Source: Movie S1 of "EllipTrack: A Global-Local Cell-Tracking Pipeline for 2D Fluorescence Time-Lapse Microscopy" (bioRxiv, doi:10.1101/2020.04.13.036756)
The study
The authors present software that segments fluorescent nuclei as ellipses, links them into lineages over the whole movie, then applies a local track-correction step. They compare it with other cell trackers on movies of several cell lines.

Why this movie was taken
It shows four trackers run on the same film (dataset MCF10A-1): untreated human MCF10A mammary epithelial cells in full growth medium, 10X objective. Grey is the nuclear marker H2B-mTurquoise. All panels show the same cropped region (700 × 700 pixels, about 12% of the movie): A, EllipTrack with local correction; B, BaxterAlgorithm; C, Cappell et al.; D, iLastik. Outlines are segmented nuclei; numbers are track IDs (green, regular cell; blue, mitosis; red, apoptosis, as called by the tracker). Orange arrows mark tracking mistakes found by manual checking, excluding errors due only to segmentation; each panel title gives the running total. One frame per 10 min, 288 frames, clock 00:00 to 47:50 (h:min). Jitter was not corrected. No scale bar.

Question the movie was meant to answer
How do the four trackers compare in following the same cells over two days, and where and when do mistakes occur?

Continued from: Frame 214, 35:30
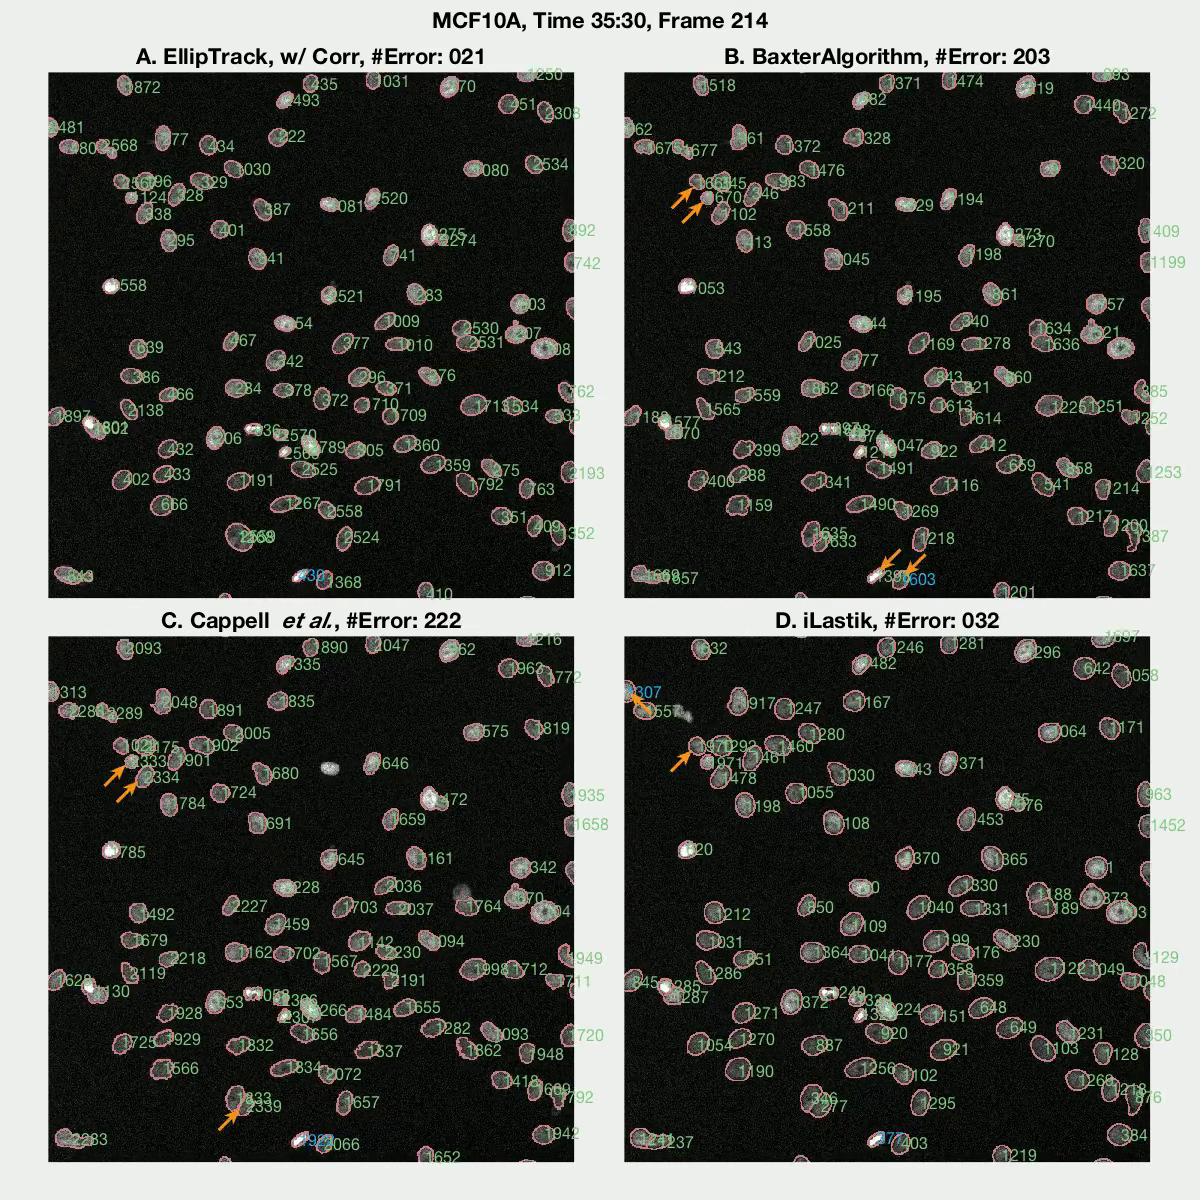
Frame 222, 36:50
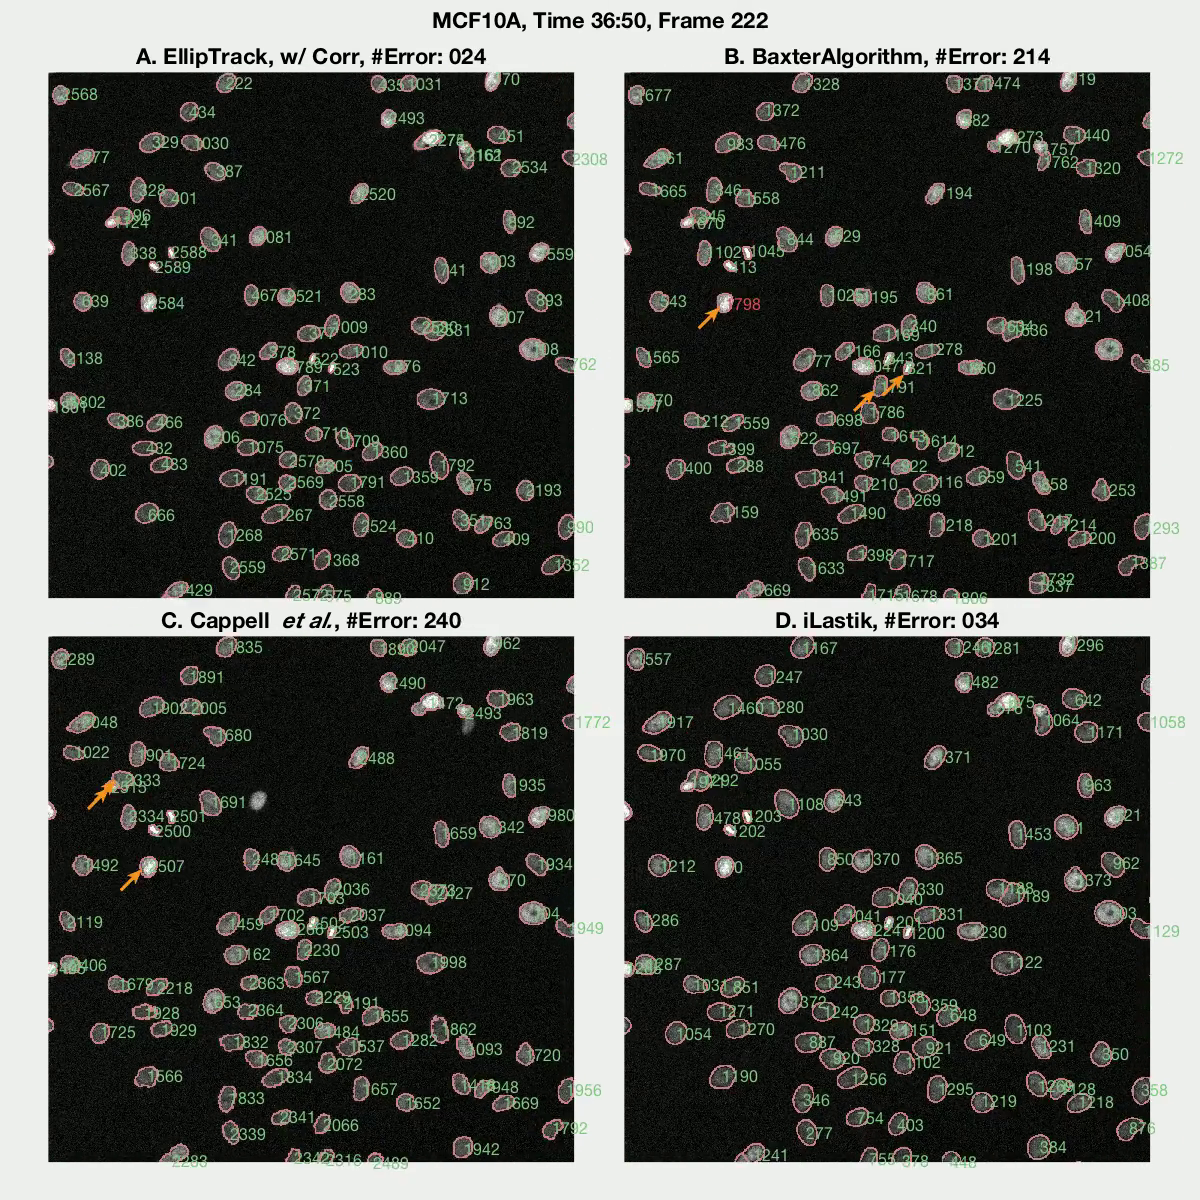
The culture continues its scattered divisions, with five cells separating chromosomes in 80 minutes. The lower-centre condensed cell and the lower-margin plate each become two dimmer nuclei by 36:00. An upper-right cell condenses at 36:00 and is a pair by 36:20. Two more, far apart, are single condensed plates at 36:40 and bright pairs now, so sister chromatids parted within one frame.

The left group crawls up and left. A cell near the middle travels about seven nuclear lengths, brightening as it goes. Its nucleus shrinks by about a fifth while its total H2B signal stays level, so this is compaction rather than more reporter. EllipTrack (36:30) and Baxter both call it apoptotic, but it is intact; squeezing during migration or mitotic entry are alternatives. One daughter of the upper-left division is small and bright again, perhaps squeezed or dying.

The large oval's left-hand daughter exits undivided while her sister re-enters at right, bright eleven hours after birth, favouring inherited H2B.

Baxter gives neighbours' IDs to newborn sisters. Totals: EllipTrack 24, Baxter 214, Cappell 240, iLastik 34.

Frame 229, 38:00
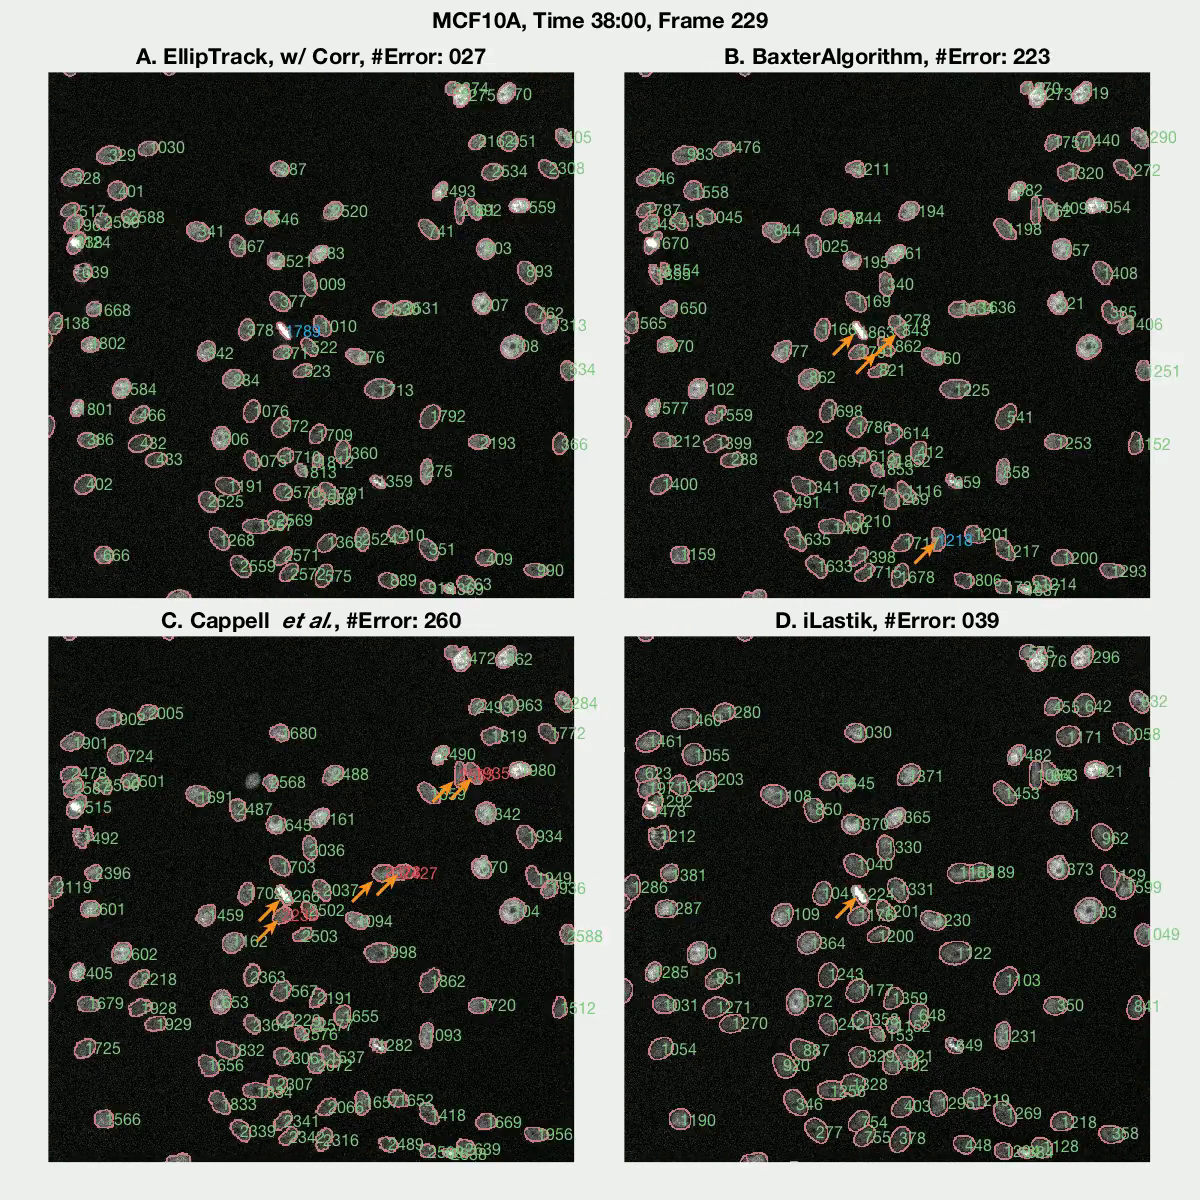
Mitosis continues cell by cell, and one upper-middle cell shows how fast it runs. Its diffuse chromatin condenses at 37:00, forms a plate at 37:10 and separates by 37:20, and by 37:40 there are two dim daughters. Cappell misses the mother and now follows only one daughter. A lower-centre cell condenses by 37:20 and leaves two small nuclei; another condenses at the lower margin at 37:40 and splits soon after. The bright central nucleus is now a narrow bar, probably a metaphase plate seen edge-on, called mitotic only by EllipTrack. Both pairs newly separated at 36:50 have dimmed, as expected of G1 daughters.

The brightening left-side cell dims again and crawls down past a neighbour undivided, weakening the mitotic-entry alternative; Cappell mistakes the two passing cells for sisters. The small bright upper-left daughter remains compact without visible fragmentation, so its fate is open.

Cappell calls several intact, crowded nuclei apoptotic; Baxter calls an interphase nucleus mitotic. Totals: EllipTrack 27, Baxter 223, Cappell 260, iLastik 39.

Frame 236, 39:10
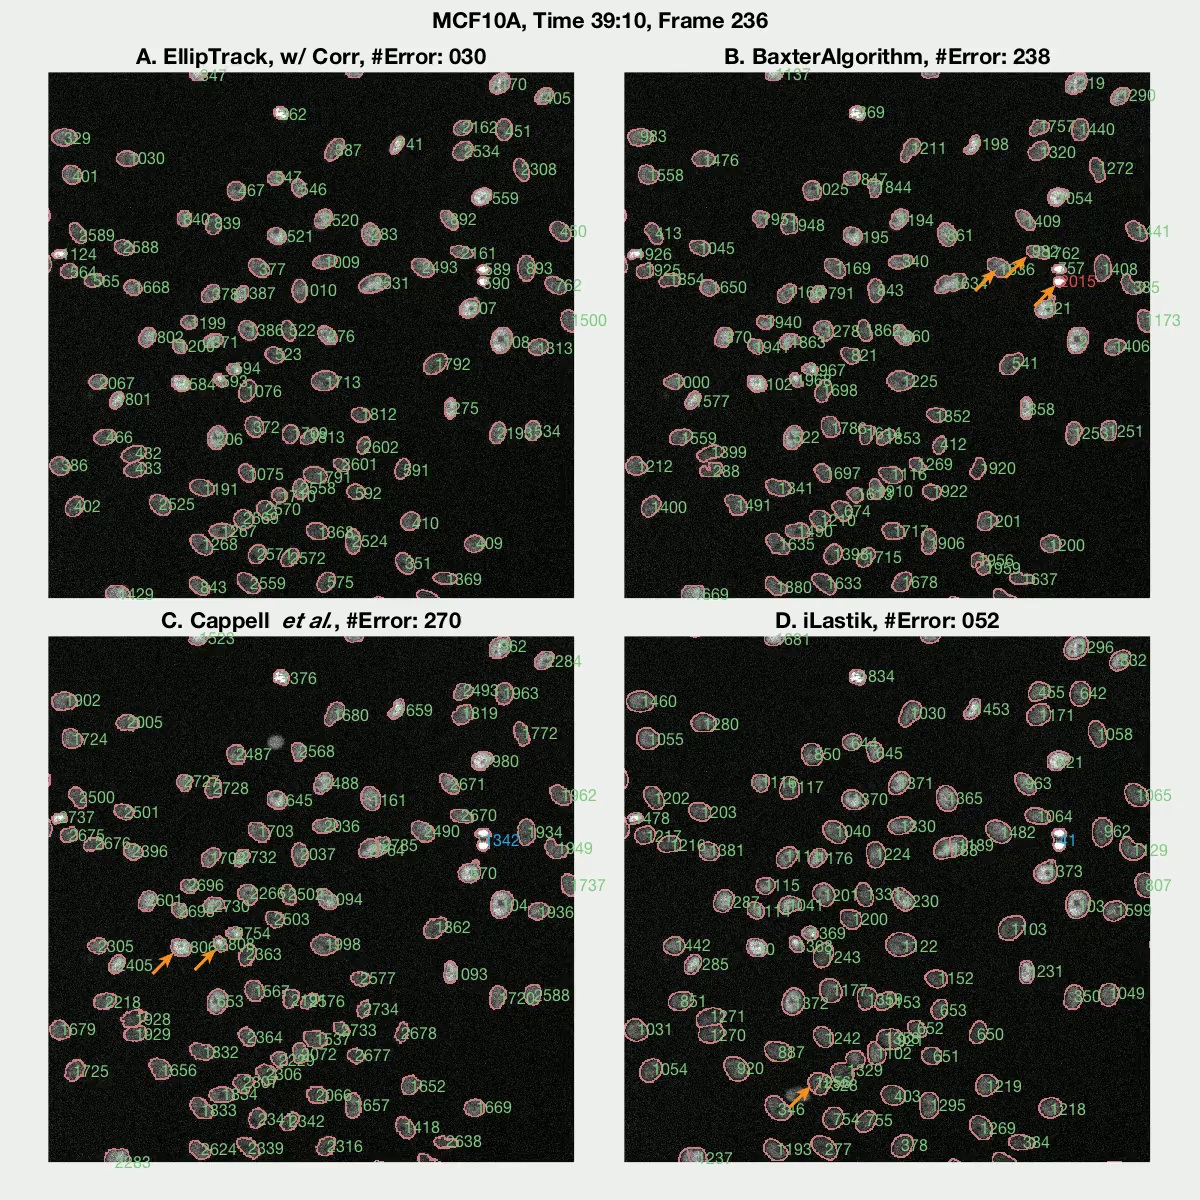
The culture divides at its busiest local pace so far: at least eight cells separate chromosomes in 70 minutes. The central bar was a metaphase plate, as suspected: it is two bright masses by 38:10 and two dim nuclei by 38:40. Its left-hand neighbour condenses at 38:10 and is a pair by 38:30, and a third nearby forms a plate at 38:40 and splits by 38:50. They are not sisters: EllipTrack's IDs give them different mothers and cycles of about 28, 13 and 16 h, so their clustering is probably chance. True sisters do match: the left-hand neighbour and its sister at upper left, both born at 25:30, divide within about 20 minutes of each other. Further pairs arise near the left edge and twice in the lower group. At right, a plate at 39:00 is now two condensed masses, in anaphase or telophase; Baxter calls one apoptotic.

A bright nucleus crawls in through the top edge, and another moves right into the newborn cluster, where Cappell errs. The ring-shaped nucleus and the small bright left-edge nucleus persist undivided.

iLastik gains unusually many errors, mostly around the crowded births. Totals: EllipTrack 30, Baxter 238, Cappell 270, iLastik 52.

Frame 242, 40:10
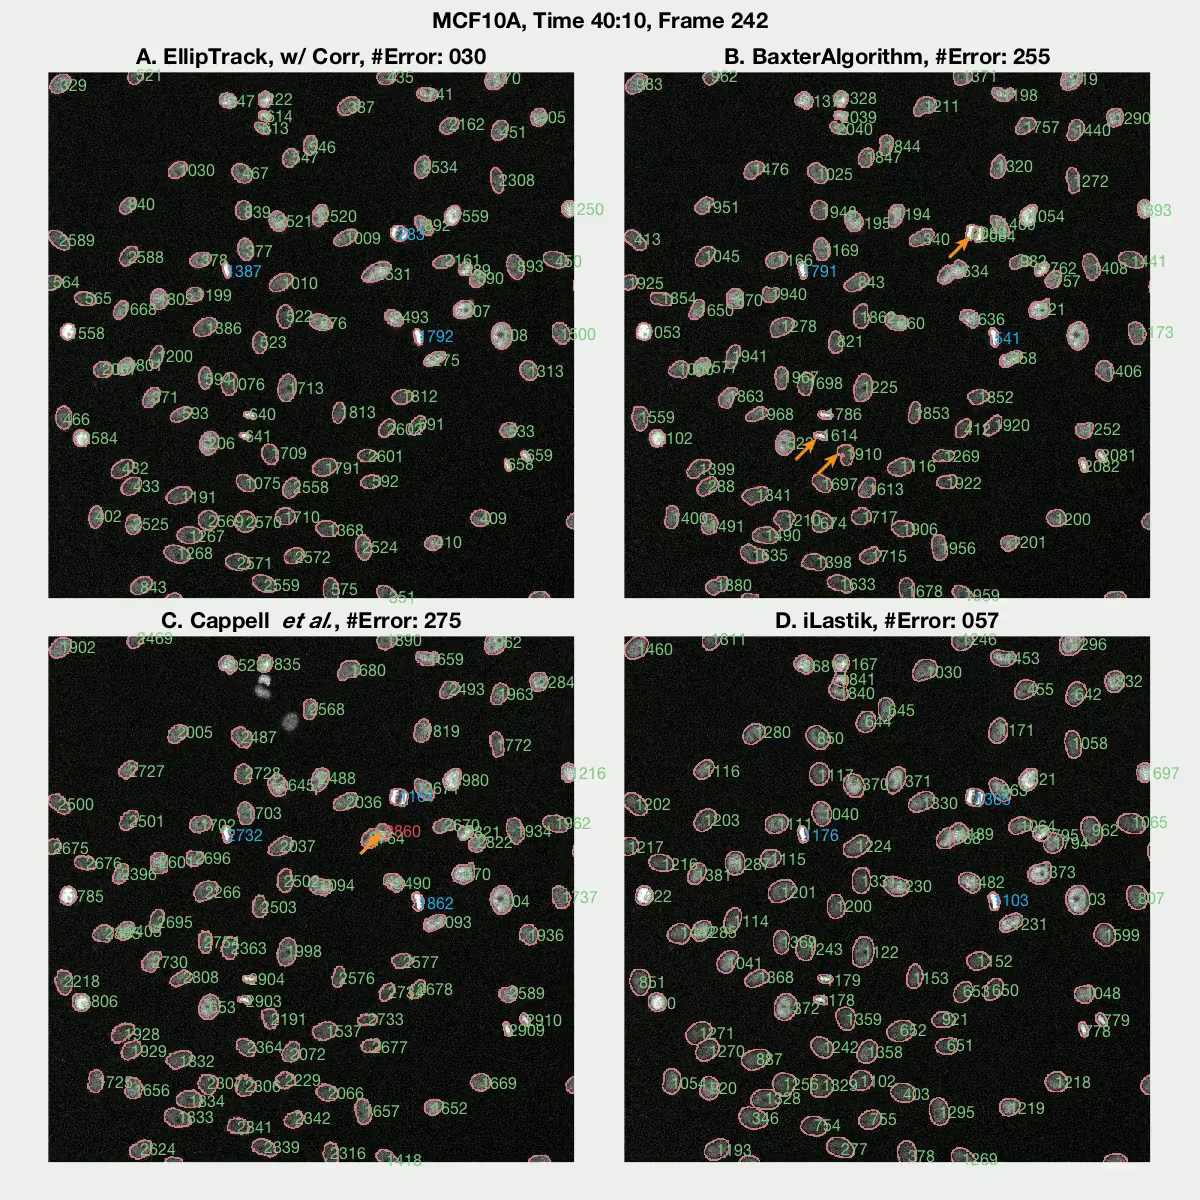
The culture keeps dividing one cell at a time, with seven cells now caught at different mitotic stages. The right-hand condensed pair has dimmed to interphase-like nuclei by 39:50. A compact cell near the top separates its chromosomes by 39:40, and a lower-right plate splits by 40:00. In the lower centre, a cell condenses at 39:30 and stays a bar until 39:50, then parts within one frame. Alignment therefore takes longer than anaphase, as expected if the spindle checkpoint waits for every chromosome to attach. Three more cells, one condensing since 39:50, are now at metaphase or early anaphase, and all but Baxter's upper one are called mitotic.

The large oval's absent daughter apparently returns from the left, since EllipTrack gives her an ID consecutive with her sister's. Both are bright over 14 h after birth, favouring inherited H2B. The lower group loosens as its cells crawl apart.

Baxter errs in that crowd and at divisions. Totals: EllipTrack 30 (unchanged), Baxter 255, Cappell 275, iLastik 57.

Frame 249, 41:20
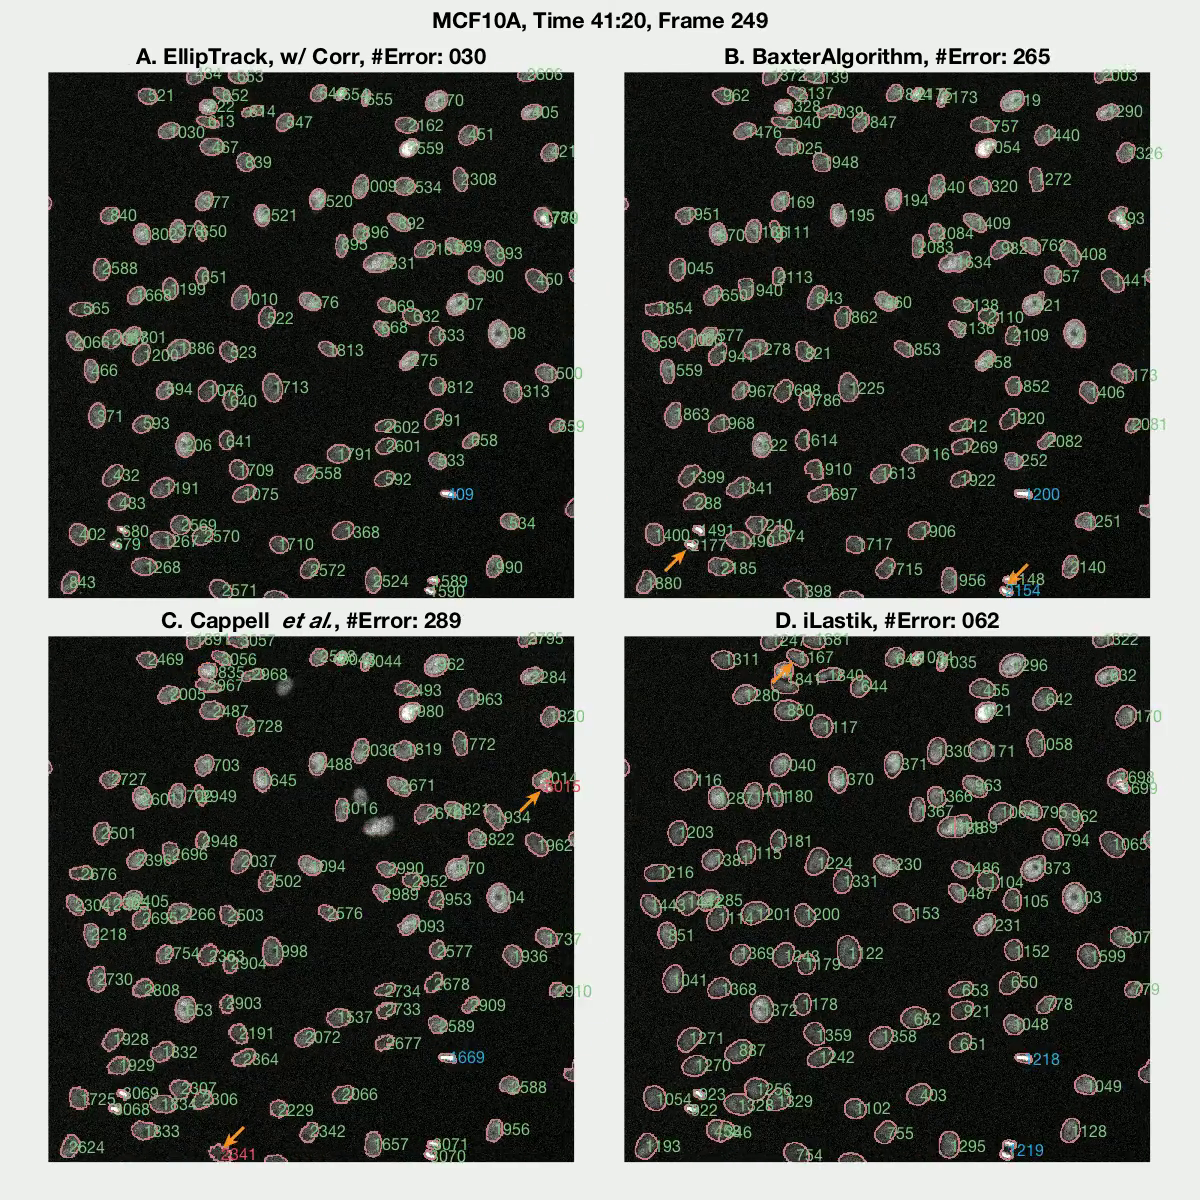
The culture is still dividing at a high local rate: nine cells separate their chromosomes in 70 minutes. The three at metaphase or early anaphase at 40:10 are all pairs by 40:20. A neighbour of the right-centre one condenses and splits by 40:40, as does a cell near the top, followed by others at the right edge, upper middle, lower left and lower margin.

The lower-margin pair and a condensed plate to its upper right probably come from sister cells, since EllipTrack, Baxter and iLastik each give their mothers consecutive IDs. The sisters reach mitosis almost together, as expected if inherited regulators set similar cycle lengths.

The lower-right newborns have dimmed and crawled about four nuclear lengths apart. One bright daughter of the large oval leaves at left; the other remains bright nearly 16 h after birth.

Cappell calls a newborn daughter and a nucleus leaving the field apoptotic, and Baxter gives a neighbour's ID to a lower-left daughter. Totals: EllipTrack 30 (unchanged), Baxter 265, Cappell 289, iLastik 62.

